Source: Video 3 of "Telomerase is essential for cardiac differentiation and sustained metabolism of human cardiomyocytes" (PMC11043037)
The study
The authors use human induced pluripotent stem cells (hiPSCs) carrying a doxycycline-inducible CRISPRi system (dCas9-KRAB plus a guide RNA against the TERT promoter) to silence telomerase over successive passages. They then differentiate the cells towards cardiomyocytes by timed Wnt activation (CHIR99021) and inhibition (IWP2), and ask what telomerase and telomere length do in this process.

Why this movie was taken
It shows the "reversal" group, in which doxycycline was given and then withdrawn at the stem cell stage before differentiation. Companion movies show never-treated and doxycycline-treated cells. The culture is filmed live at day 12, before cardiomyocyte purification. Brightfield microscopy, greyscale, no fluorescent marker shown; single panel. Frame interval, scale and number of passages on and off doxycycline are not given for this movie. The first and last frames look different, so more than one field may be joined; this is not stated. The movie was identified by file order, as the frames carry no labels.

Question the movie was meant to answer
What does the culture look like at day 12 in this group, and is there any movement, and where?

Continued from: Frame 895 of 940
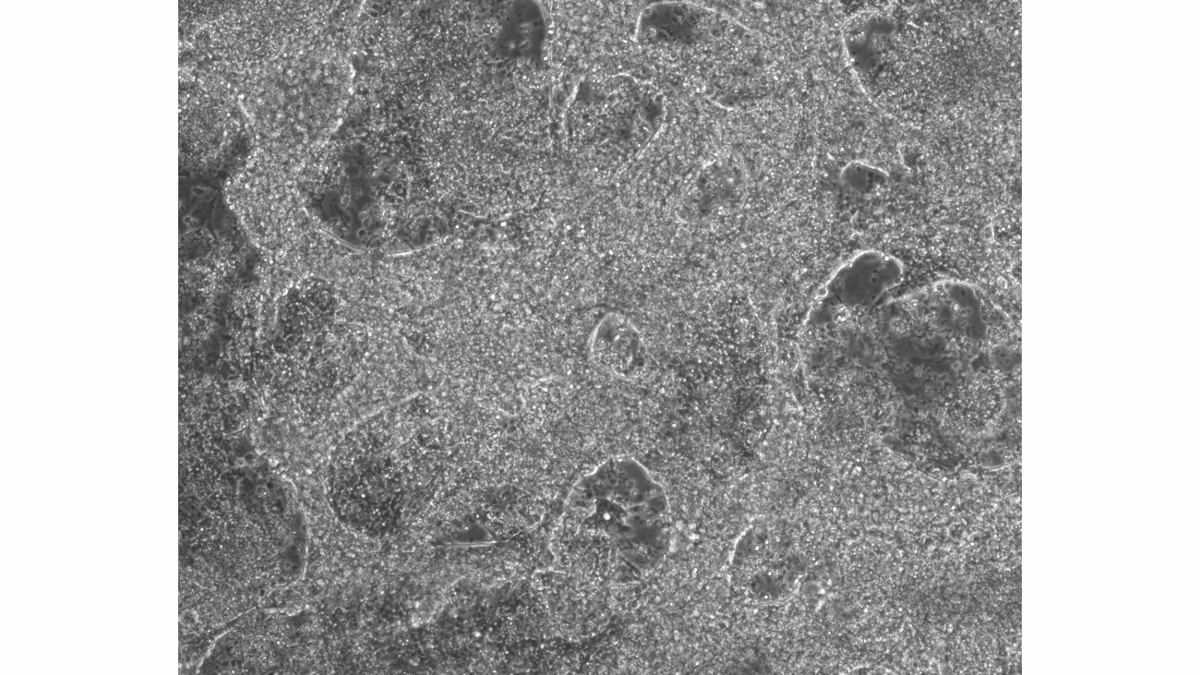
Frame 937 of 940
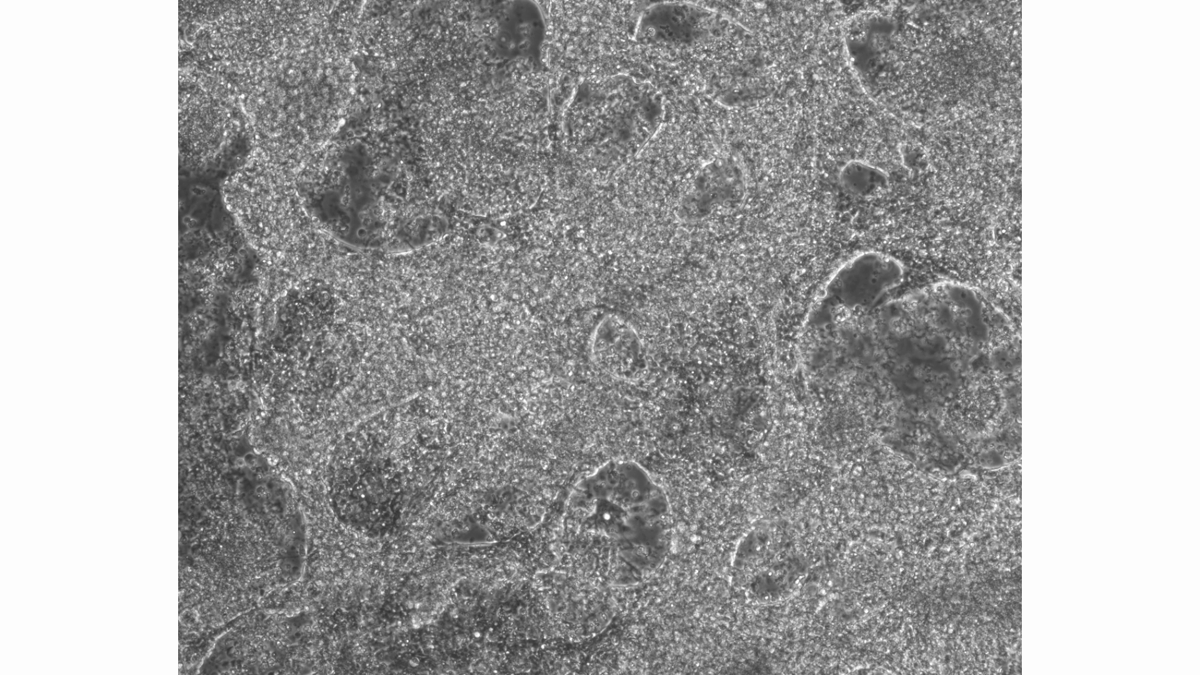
The sheet beats to the end of the film. With the dish at rest, tissue between the strand-crossed area and the small oval swings out near frame 913, back within about ten frames and out again near 936, by 0.3–0.4% of the field width. The rim beside the crescent pocket moves about half as far or less, and the floor of the thin area above the long arc hardly at all. The last few frames, where the tissue looks different, include the start of this final swing; a slight softening of the granules and sharpening of some borders accompany it. A small focus shift probably adds to the change, and a beat that lifts the sheet could also alter focus.

Across the fields filmed, this reversal-group culture forms a dense, patchy, attached tissue that beats spontaneously on a steady rhythm, mostly in its thick bands. Cells with this history can therefore build tissue that contracts and is probably electrically coupled. How many are cardiomyocytes, and whether restored TERT is the reason, needs cardiac markers, telomerase measurements and the companion groups.

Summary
By day 12, these hiPSC derivatives, cultured after TERT silencing and doxycycline withdrawal, had formed a dense, attached, probably multilayered tissue that beats spontaneously. In every field held at rest, parts of the sheet swing out and back about every 25 frames (for example near frames 9, 33, 61, 85 and 109; 355, 381 and 405; 539, 565, 589 and 613; 663, 687 and 713; 763, 813 and 838; and 913 and 936). Each stroke is small, at most about 0.4% of the field width. Directions repeat from beat to beat at one place but differ between places, and some spots stay still, so a shaking dish cannot explain them. This fits cardiomyocytes whose calcium release shortens sarcomeres, coupled well enough to share a rhythm.

Larger displacements came from dish moves (around frames 119–133, 193–205, 315–331, 411–429, 491–515, 621–639, 713–739, 775–801, 841–861 and 883–895). Beating could be recognised beneath several of them. Focus shifts were separate and did not reverse with each beat, notably around frames 233–285, 353–369, 533–579 and 653–669.

Thick granular bands alternate with thinner patches throughout. Better focus revealed attached, mesh-like cells on many patch floors, so few are truly bare. No opening lastingly widened or closed. Frame interval is unknown, so the beat rate cannot be given per minute.

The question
Answered for appearance and movement. The culture is a continuous but patchy, layered sheet whose thin areas have curved rims (frames 1, 205, 491, 713 and 937). It moves rhythmically in all the fields filmed. The strongest sites are the thick bridge by the node (frames 1–193), the dense tissue beside the raised cluster (331–411), the straight-sided edge and the thick tissue beyond the large thin area (511–621), the base of the tongue (639–713), the tissue around the small circular area (739–839) and that between the strand-crossed area and the oval (861–937). Several thin floors hardly move, although the large area's floor in frames 511–621 does.

In the companion movie of never-treated cells, the tissue also beats, about every 22 of its frames, with larger strokes (about 1% of the field width) over nearly the whole view. In the doxycycline-treated companion, most rest periods show only small, weaker patches of motion. The reversal culture lies between them in these single movies, whose scales and frame rates may differ. That is consistent with improved cardiac differentiation after reversal, but the movie does not show that restored TERT caused it, nor which cells contract and which are pulled.

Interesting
First, thick bands carry most of the beating, while many thin meshed patches stay nearly still (frames 1, 411, 491 and 713). Cardiomyocytes may be concentrated in the bands, with flat, perhaps stromal cells between, or thin cells may simply be better anchored. I am confident of the pattern, not of identity. Cardiac troponin T and vimentin staining after calcium imaging of the same field would test this.

Second, separate bands move in time but in different directions, and tissue on two sides converges on the small circular area (frames 739–839). One excitation wave may drive several contractile islands, or a few sites may pull passive neighbours; moderate confidence. Fast calcium or voltage imaging with motion mapping, and a gap-junction blocker, would separate these.

Third, strands and folds lie near beating tissue at the node, the straight-sided edge and the strand-crossed area (frames 205, 621 and 883). Repeated tugging may align or stretch them, or they may be remnants of earlier retraction; low confidence. Blebbistatin or mavacamten during earlier time-lapse, with laser cutting to measure recoil, could distinguish these.

